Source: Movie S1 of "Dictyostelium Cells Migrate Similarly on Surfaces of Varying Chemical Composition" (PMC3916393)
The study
The authors plate the social amoeba Dictyostelium discoideum on surfaces of different chemical composition and examine adhesion and movement of single cells and of groups, and the roles of actin, myosin II and talin.

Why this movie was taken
It belongs to the part on collective behaviour of starving cells. Wild-type cells (the matching figure says strain AX3), starved and pulsed with cAMP for about 4.5 h beforehand, were plated in buffer. Four labelled panels: glass coated with bovine serum albumin (BSA, top left), acid-washed uncoated glass (top right), glass coated with poly-L-lysine (PLL, bottom left), and glass coated with a perfluorinated carbon chain (FCC, bottom right). There is no fluorescent marker: cells and cell groups appear white on black at low magnification (dark-field according to the caption; the methods describe phase contrast adjusted to give bright objects). One second of movie is one hour, 6.5 h in total; no clock is visible in the first and last frames. Scale bar 1 mm.

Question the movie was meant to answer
How do starving cells organise collectively over time, and does the surface make any difference?

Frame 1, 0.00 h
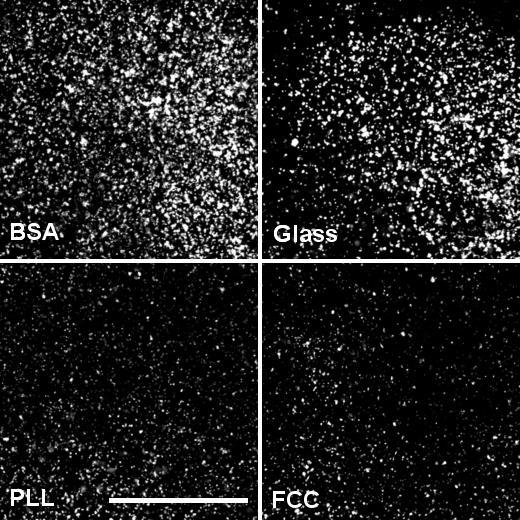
Starving Dictyostelium amoebae switch from solitary feeding to a social programme. Work elsewhere shows that they secrete cAMP in pulses, sense it through the receptor cAR1 and relay it to neighbours while crawling up the gradient. Actin polymerisation pushes the front, myosin II retracts the rear, and talin helps couple the cytoskeleton to the substrate. Cell-cell adhesion molecules then join the cells head to tail into streams that feed mounds. These cells have had about 4.5 h of cAMP pulses, so they should already express much of this machinery. The four coatings test whether collective organisation depends on how the surface is gripped, since Dictyostelium lacks true integrins and adheres fairly nonspecifically.

At plating, the population is still dispersed: single cells and small clumps lie scattered on all four surfaces, with no clear streams or mounds. The clumps, most obvious on BSA and glass, probably formed during pulsing in suspension or by chance settling. Cells look denser on BSA and glass, unevenly so, and sparser and fainter on PLL and FCC. Flatter cells might scatter less light, but fewer may simply have landed there. Because cAMP relay depends on cell spacing, density could influence later timing independently of surface chemistry.

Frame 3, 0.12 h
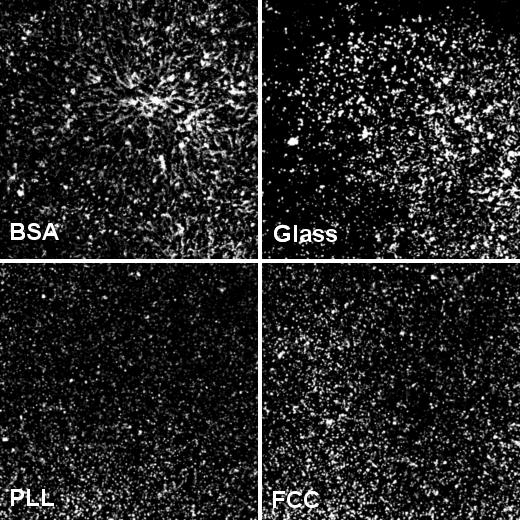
Cells on BSA have switched from scattered individuals to chemotactic streaming within about 7 minutes. Around a clump already present at plating, they form thin chains that converge radially from several hundred micrometres away, with another focus beside it. At a typical crawling speed of roughly 10 µm/min, cells could cover only about 70 µm in this time. The chains therefore probably arose mostly by local elongation and head-to-tail alignment as a relayed cAMP signal, which in other work travels much faster than the cells, swept outward from the clump. Such speed fits cells primed by pulsing.

On glass, cells in the densest region begin to elongate and converge on a clump, while sparser areas stay punctate, consistent with density setting the timing.

PLL and FCC populations remain unaligned, but many more cells are now visible, especially on FCC. Their initial sparseness was therefore at least partly temporary, probably because cells were still settling into focus. This makes density and settling time, as well as adhesion, possible causes of the lag.

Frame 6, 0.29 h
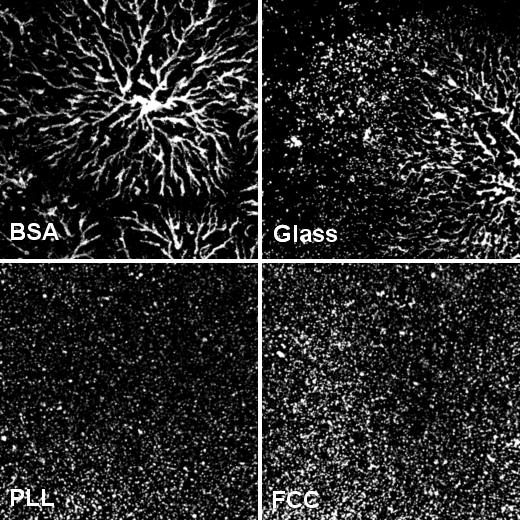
The cells on BSA are consolidating chains into true streams. Thin files fuse sideways into thick, branching trunks, and the ground between them empties as solitary cells join. Cells in a stream probably relay cAMP together and stick to one another, making it a stronger local attractant than lone neighbours. The second focus seen earlier beside the main centre has been absorbed into its streams, whereas cells farther away have formed separate streams. A cell-poor gap now divides the two territories, probably because cells on either side followed different centres.

On glass, streaming spreads outward from the dense clump even though the chains point inward. This supports recruitment by a relayed signal. Cells in the sparser outskirts remain punctate, and their clumps draw no streams.

Cells on PLL and FCC still show no streams. Parts of the FCC population now look about as crowded as streaming regions on glass, so low density alone is a weaker explanation; late settling or altered adhesion and motility remain possible.

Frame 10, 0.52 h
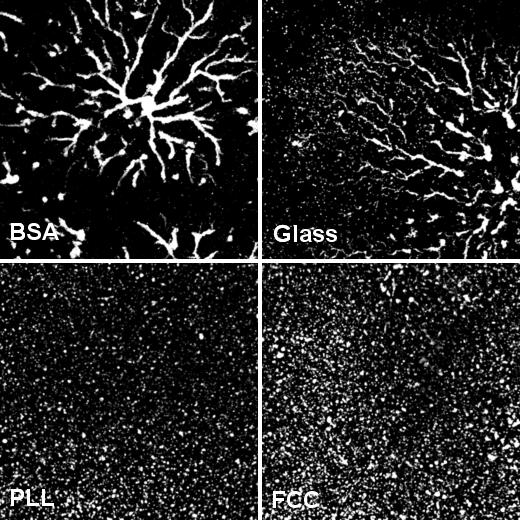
The cells on BSA are moving from recruitment to consolidation. Neighbouring streams merge into fewer, thicker trunks, their outer ends draw inward, and the centre rounds into a compact mass, probably an early mound. Some streams also lose contact with their trunks and contract into separate clumps, so not every recruited cell is reaching the main centre. Cohesion and contraction may locally outpace resupply from the emptied periphery; in other work, secreted counting factor also promotes stream break-up (PMC6592521).

On glass, recruitment reaches the outskirts that had stayed punctate. The inward-pointing order spreads outward by about 0.5 mm in 14 minutes, roughly 40 µm/min and several times a typical crawling speed, so cells are probably answering a relayed signal where they stand. Older streams near the centre thicken and gather into several clumps. The outlying clumps shrink or vanish as chains form, so they behave more like loose reservoirs of cells than rival centres.

FCC cells form larger clusters locally, and beside some of them a few cells line up into short threads roughly 0.1-0.2 mm long. Head-to-tail alignment is therefore already possible there, but it stays local and builds no radial network. PLL cells remain dispersed, so their delay persists after many cells have become visible.

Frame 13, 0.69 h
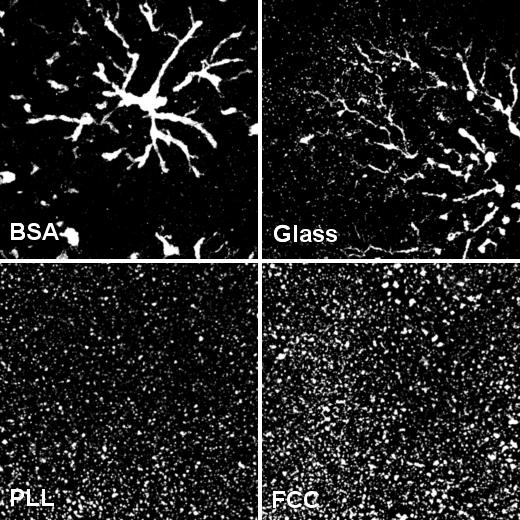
The BSA aggregate is drawing in its streams faster than cells can refill them, so the network is breaking and rejoining. One large stream parts just outside the mound: its inner end is absorbed, leaving the branched outer part isolated. Probably cells nearest the mound pull forward, aided by their mutual adhesion and myosin II contraction, until contacts behind them fail. Elsewhere two detached streams reconnect to a trunk, and a ragged loop collapses into a clump. Breakage is therefore partly reversible, and fragments still seem to sense the centre.

On glass, chains mature farther out as cells between them are swept up, while inner streams shorten into several rounded aggregates. One outlying clump becomes compact and grows short arms, so my view of these clumps as only loose reservoirs was too general; this one may become a local centre.

FCC cells pull their short threads into coarser, rounder clusters within about 7 minutes, so the alignment is real but brief. Short-range encounters and cohesion still seem to outweigh long-range recruitment. PLL cells remain dispersed.

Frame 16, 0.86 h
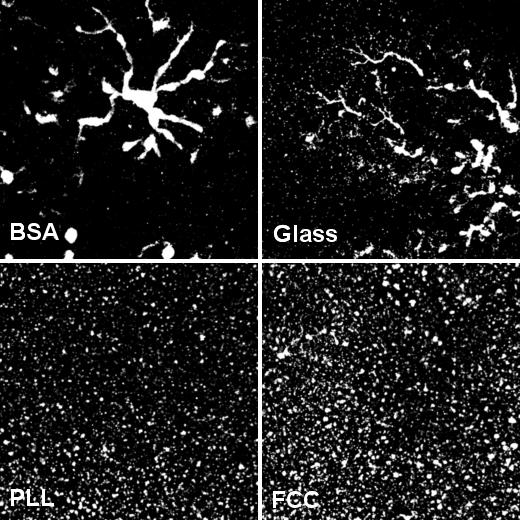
The BSA aggregate is recapturing streams it had lost while shedding others. The branched stream isolated at 0.69 h crawls inward and rejoins, supporting the idea that fragments still sense the centre. Another fragment loses its outer end but bridges back to the mound. Meanwhile a branched stream on the opposite side separates and bunches up. Smaller outlying clumps become smooth and round, probably because cohesion now outweighs recruitment.

On glass, compact aggregates in the dense region become lobed and join into irregular masses. Farther out, some chains fuse into thicker streams, but others dissolve into patches of loose cells. Their head-to-tail contacts are evidently still reversible, perhaps failing when guidance becomes weak or conflicting. The outlying clump I called a possible centre also loosens, weakening that reading.

FCC cells build a longer, branched chain than the earlier short threads, linked to a cluster in a crowded region and reaching 0.2-0.3 mm. They can therefore stream on this surface, so the difference is at least partly delay. PLL cells remain dispersed, apart from a few clumps drawing together in one place.

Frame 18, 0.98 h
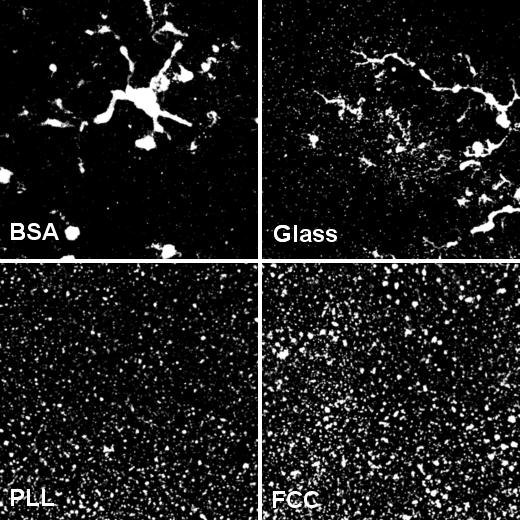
The cells on BSA are splitting their streams into short, thick arms and separate clumps as the mound draws in what stays attached. Two arms lose their thin outer ends, and the branched fragment shed earlier rounds up without rejoining. Another arm breaks into several pieces, and its base beside the mound loosens into a patch of distinguishable cells. Pulling alone would not scatter them, so cell-cell adhesion or shared guidance probably also lapses locally.

On glass, two streams join end to end into one long route to a compact aggregate, while lobed masses nearby reorganise into rounder aggregates and thick trunks. Chains between these and the outskirts dissolve further, perhaps because cells there receive competing or fading cAMP signals. The outlying clump has compacted again, so its state fluctuates.

FCC cells lose their branched chain, leaving separate clusters: they can align, but not yet sustain a stream. PLL cells fuse a few neighbouring clumps into one small cluster with stubby arms, less than 0.1 mm across; elsewhere they remain dispersed.

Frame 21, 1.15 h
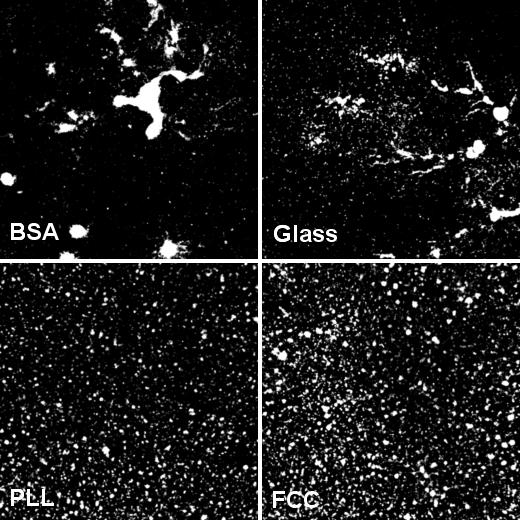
The cells on BSA are both reclaiming and losing material. A rounded clump beside the mound joins one of its arms, and another clump is drawn into a new side arm. Rounding up therefore does not rule out rejoining. Elsewhere an arm detaches and another thins into loose cells. Even compact outlying clumps loosen, one growing a fringe of cells; since the ground around it was nearly empty, these cells are probably leaving rather than arriving.

On glass, the long route fails: its outer part scatters while its inner part shortens toward a rounding aggregate. Yet loose cells in the middle region realign into new chains pointing at a neighbouring aggregate, first near it, then farther out. Dispersed cells thus stay responsive, favouring a lapse or switch of guidance, perhaps as relay centres compete, over permanent loss of signalling.

FCC cells form one small cluster with short, thin arms, too new to call a centre. The small branched PLL cluster pulls in its arms and becomes a compact clump without recruiting a stream; the other PLL cells remain dispersed.

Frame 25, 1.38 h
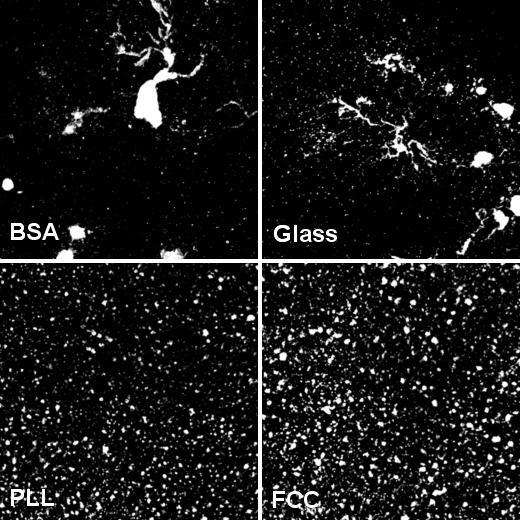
The cells on glass have abandoned one aggregate and are organising around a new centre. The chains that pointed at the neighbouring aggregate break near it into clumps and loose cells. Their outer bend then gathers branches from several sides, and a long stream grows between it and a patch of previously scattered cells. This favours a switch of guidance, probably to a new local cAMP source, over permanent loss of signalling. The older aggregates round up as their feeding stream splits into separate clumps, perhaps because cohesion outpaces resupply.

On BSA, the mound absorbs its side lobes into one elongated mass, while fragments and loose cells beyond its neck reconnect as a branched stream tree. Some outlying clumps loosen or disperse, so recapture remains selective.

FCC cells lose the small armed cluster, so it was not a stable centre, and gather into coarser clusters with fewer single cells between them. PLL cells remain mostly dispersed.

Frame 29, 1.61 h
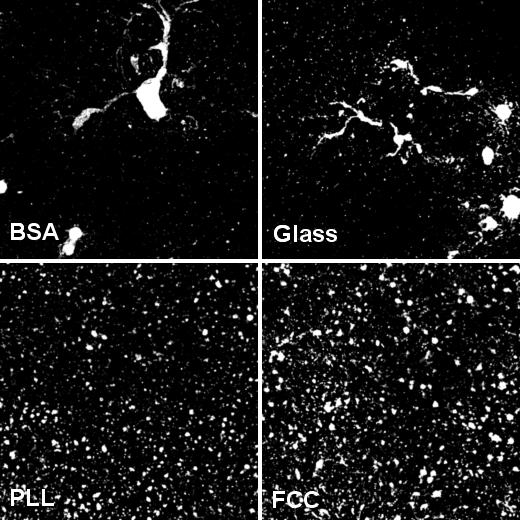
The cells on glass are turning aggregates back into streams, so compaction there is not a commitment. Two outlying compact clumps draw out toward each other and fuse into one thick stream, while the loose patch nearby condenses into a chain leading toward them. The previously scattered patch farther out aligns and joins the main stream as a side branch, showing renewed recruitment. That stream then snaps near the centre, whose arms retract into a rounder mass. Small clumps beside an older aggregate move toward this centre but loosen into single cells, and two aggregates gain fringes of loose cells. Fluctuating cAMP guidance and reversible cell-cell adhesion could together explain these reversals.

On BSA, the isolated stream bridges back to the mound, first thinly and then more robustly, while two side arms detach and loosen. The main trunk persists, probably because it still has cells to supply it.

FCC cells begin a faint chain between clusters; PLL cells remain dispersed.

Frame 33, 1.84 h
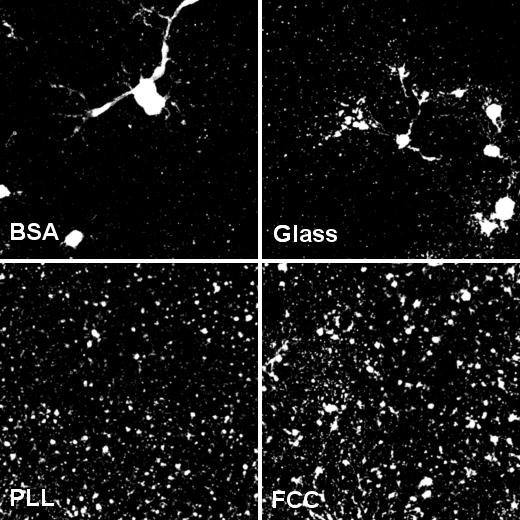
The cells on glass are redistributing supply around the new centre: it loses one source while recruiting two others. Loose cells on its far side align into a chain that joins it, briefly parts and reconnects. Small clumps nearby draw out into another arm, which then bridges to the remains of the thick stream that fused at 1.61 h; that fusion was short-lived. Meanwhile the branched stream that snapped off first thickens toward the centre, then breaks into clumps and loose cells, some strung out toward the centre. Probably guidance persists while cell-cell cohesion fails.

On BSA, the mound absorbs its looped side stream, and the bridged stream condenses from a loose fan into a tight arm with thin outer branches, so it is now collecting cells. Two outlying clumps merge into one.

FCC cells lose the faint chain, but finer chains persist and multiply in a crowded region, and a branched one forms elsewhere, suggesting that streaming is becoming sustainable. PLL cells remain dispersed.

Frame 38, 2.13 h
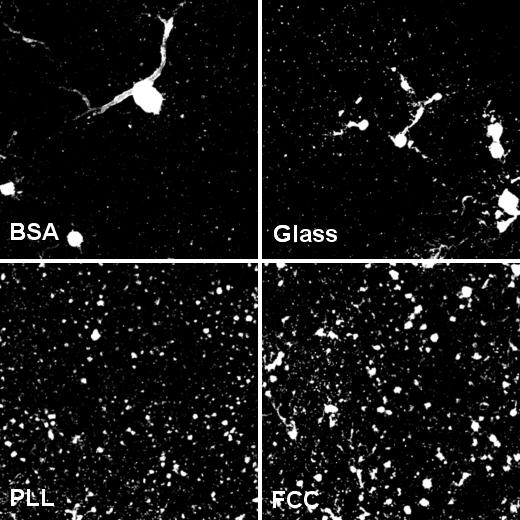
The cells on glass regain cohesion, but the new centre captures only part of what lies beside it. The clumps that had broken apart there condense into a stream with a compact leading head. The stream's thin tip runs ahead, parts from the head and crosses to the centre, where it is drawn in as a short arm, while the head and the cells behind it stay back and round up. Probably cohesion within the group outweighs a weak or changing cAMP cue for all but the leading cells. The centre's branched arm breaks, then reconnects more thickly, while its opposite chain detaches. Elsewhere, loose cells around an older aggregate align into thin, curved chains that are partly absorbed, showing that old centres can recruit again. Two neighbouring aggregates touch, and another radial fan forms at the field edge.

On BSA, the mound absorbs its short side arms, and its main trunk loses its distant end, so supply is dwindling. Outlying cells still form a thin stream pointing inward.

FCC cells build a chain feeding a cluster, but other chains contract into clumps. PLL clumps draw together into two irregular groups, one with short arms, as a smaller group did at about 1 h; short-range gathering is becoming more common there.

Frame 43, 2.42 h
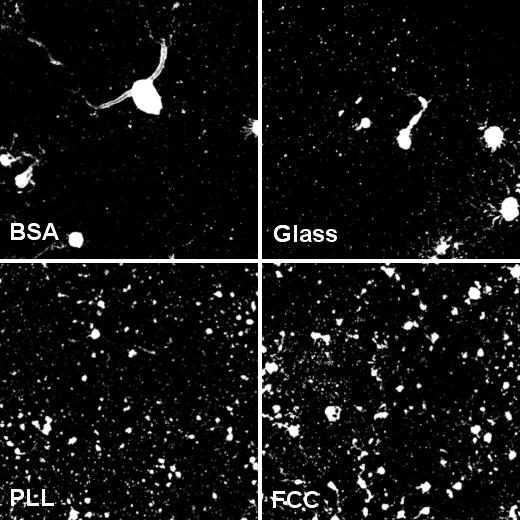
The cells on glass are merging centres into fewer, larger aggregates while still trading cells with their surroundings. The two touching aggregates fuse and become nearly round within about 15 minutes, as expected if cell-cell cohesion pulls them into one mass. Their larger neighbour absorbs its lobes while chains around it scatter; those loose cells then realign as short radial chains, probably because a renewed cAMP cue reorients them. The fan at the field edge condenses into a thick, curved stream, then frays into a spiky cluster, so its cohesion was temporary. The newer centre takes in or loses its side branches, keeping one thick, shortening arm.

On BSA, the mound's two remaining arms narrow and shorten as supply dwindles. The distant inward-pointing stream lengthens, then contracts without joining. One outlying clump gains an arm reaching out of view, which suggests local recruitment. Another does the opposite: it sends arms toward the mound and creeps roughly 0.1 mm that way, so it is probably answering the mound's signal rather than acting as a centre.

FCC cells close one cluster into a ring, perhaps cells circulating, though rotation is not resolved. PLL cells compact a few clusters and form one short, thin chain, so alignment is possible there too.

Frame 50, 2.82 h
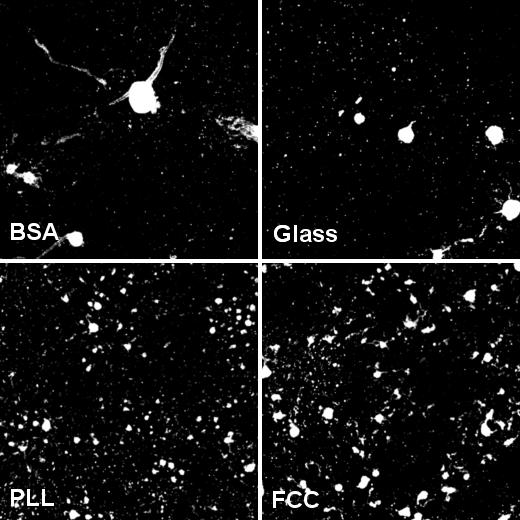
The cells on glass are finishing consolidation. The newer centre draws in its last thick arm until only a stub remains, and two other aggregates become smooth and round as the nearby cell supply runs low. At the field edge, the frayed cluster compacts, then a beaded chain forms between it and the large aggregate. Recruitment therefore continues where cells remain, though the chain's direction of travel is unclear.

On BSA, the distant stream that had contracted stretches out again and nearly reaches the mound. It probably remained responsive, with the mound's cAMP signal realigning it. The mound's own arms thin and shorten. Outlying clumps are less stable: the edge aggregate unravels into a broad patch toward the mound, perhaps because cohesion fails or its cells are being drawn away.

FCC cells fill in their ring, so lasting circulation is unlikely. Elsewhere, clusters merge into a large curved aggregate, and others grow short, branched arms, so recruitment remains local. PLL cells lose their short chain and stay as dispersed, compact clumps.

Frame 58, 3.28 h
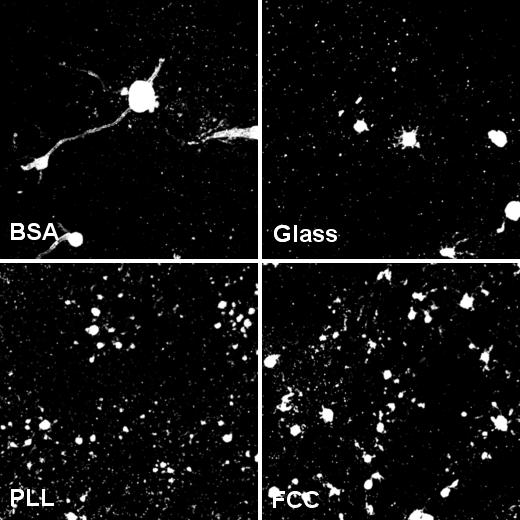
The cells on BSA are reopening supply to a mound that seemed to be running out of cells. Within about 10 minutes, a loose fragment and scattered cells link into a thin stream joining the mound to two outlying clumps. The stream thickens while the clumps loosen, merge and trail a tail, probably because a relayed cAMP cue realigns cells faster than they could crawl the whole distance. The other distant stream delivers only its tip: this nears the mound's short arm, condenses into a small clump, closes the last 0.15 mm and touches the mound by 3.28 h, while the cells behind it thin out. At the field edge, the unravelled patch condenses into a thick trunk with a frayed end; it may be feeding a centre outside view.

On glass, two rounded aggregates sprout radial spikes, so "finishing consolidation" was premature. With little around them to recruit, these are probably cells moving outward as cohesion loosens. The beaded chain breaks apart, but one piece crawls on to the larger aggregate and reaches its margin, which shows the direction of travel left open before.

FCC cells form a longer stream that breaks into clumps, while faint parallel chains appear among loose cells: alignment is spreading but remains short-lived. PLL cells stay in compact, dispersed clumps.

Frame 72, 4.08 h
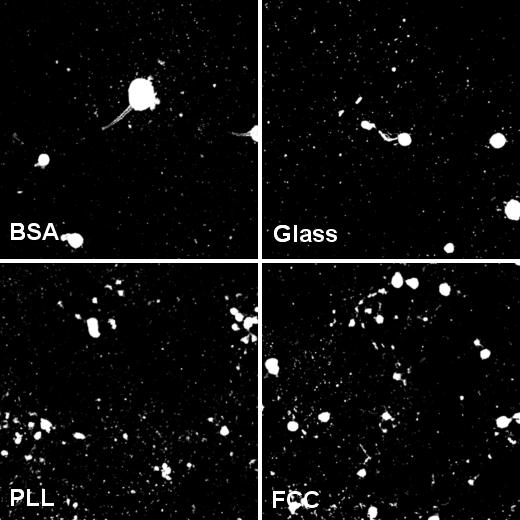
The cells on FCC are coarsening into fewer, rounder aggregates, now partly by directed recruitment. One ragged cluster gathers itself, extends a neck to its larger neighbour and fuses with it, while loose cells near the upper aggregates align into a branched stream pointing at one of them, then partly break up. Two other clusters grow arms that bridge, but the link fails and both shrink, probably because cohesion or the shared cAMP cue did not last.

On BSA, the reopened stream separates from its outlying clump, which rounds up, while the mound keeps shortening the remainder. The edge trunk draws into a compact aggregate, supporting a centre there.

On glass, larger aggregates are taking cells from smaller ones. One aggregate loses its spikes within about 7 minutes, so they were transient rather than sustained cell loss. Its neighbour then sends a chain toward it and elongates; by 4.08 h the chain has parted from the neighbour and joined the larger aggregate, handing over about a third of the neighbour's visible area. The beaded chain re-forms from a small aggregate, parts from it and is drawn into the largest one, and the small one rounds up.

PLL cells fuse neighbouring clumps into an elongated mass, consistent with short-range cohesion without streams.

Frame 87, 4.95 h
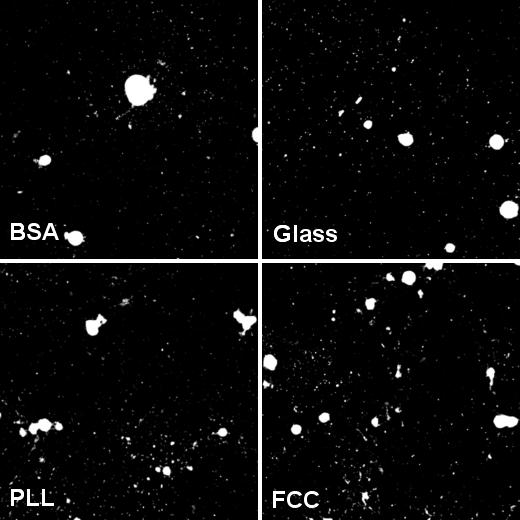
The cells on FCC and PLL are coarsening mainly by fusion of neighbouring groups, while those on BSA and glass are using up their last connections. On FCC, two upper aggregates turn spiky, touch, fuse and round up within about 20 minutes, probably as cohesion and cortical tension even out the mass. The short stream beside them condenses into a separate clump, and small clusters below merge into one. Contact is not always enough: another pair stretches together, then separates. An aggregate that had absorbed its satellite sprouts spikes, then draws out a tail toward a larger neighbour and moves about 0.13 mm that way, so its cells are probably responding to that neighbour rather than simply coming apart. Clusters farther off do dissolve into loose cells, so compaction remains reversible.

PLL cells go further than before: scattered clumps gather into a tight row and two lobed masses. One is still lobed 40 minutes after its clumps joined, so rounding is slower than on FCC. In other work, PLL holds these cells strongly enough to hinder migration (PMC4938087), and such adhesion may also resist rounding.

On BSA, the mound steadily draws in or loses its arm until only a faint thread remains. On glass, the larger aggregate retracts the chain it took from its neighbour, leaving that neighbour as a small, round clump.

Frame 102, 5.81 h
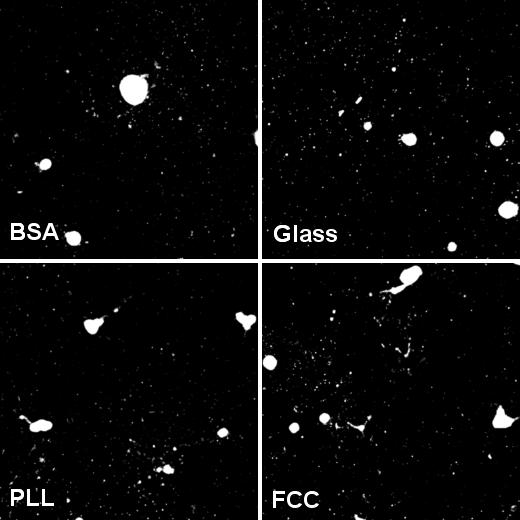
The cells on FCC are still consolidating over distance, as whole groups move and stream into larger ones. The tailed aggregate travels steadily toward its larger neighbour at roughly 6 µm/min, touches it by about 5.6 h and fuses, so the whole group keeps one direction. Near the top, two large aggregates meet and fuse, while a round satellite loosens, stretches into a stream, connects by a neck and is drawn in. Loosening may let cells realign to a stronger cAMP source. A smaller cluster grows branched arms toward a rounded neighbour without joining it.

PLL cells fuse their row of clumps into one elongated mass, which gains a thin side chain; another mass gains a beaded chain linking a small clump. Short-range recruitment therefore works there too, on a smaller scale and later.

On BSA, the mound loses its thread and rounds up. Aggregates on glass barely change, and many remaining small objects stay put, so they are probably unresponsive cells or debris.

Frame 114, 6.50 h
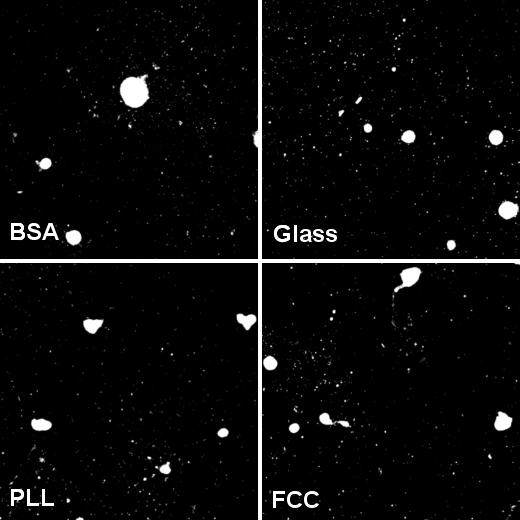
The FCC cells are still recruiting at 6.50 h, now through true streams. The branched cluster that had not reached its rounded neighbour pulls in its arms, stretches into a bar and links up by about 6.15 h. It snaps, but the detached outer clump follows and has nearly or fully reconnected by 6.50 h, so its guidance apparently survived the break. The upper aggregate draws in most of its satellite. Loose cells below then line up behind the remaining neck, first near it and then farther out, as expected if cAMP relay spreads outward while cells move inward.

PLL cells lose the side chains from two masses, at least partly by absorption. Their masses stay uneven but are slowly rounding, the elongated one shortening from about 2.1 to 1.8 times as long as wide, so strong adhesion may slow rounding rather than prevent it. BSA and glass aggregates hardly change beyond slight rounding, and none forms an obvious slug.

All four populations therefore aggregate, but cells on BSA and glass stream earlier, FCC cells later, and PLL cells mostly by local clumping. Unequal density may contribute for PLL, but FCC cells came to cover as much of their field as BSA cells by about 0.3 h and still lagged.

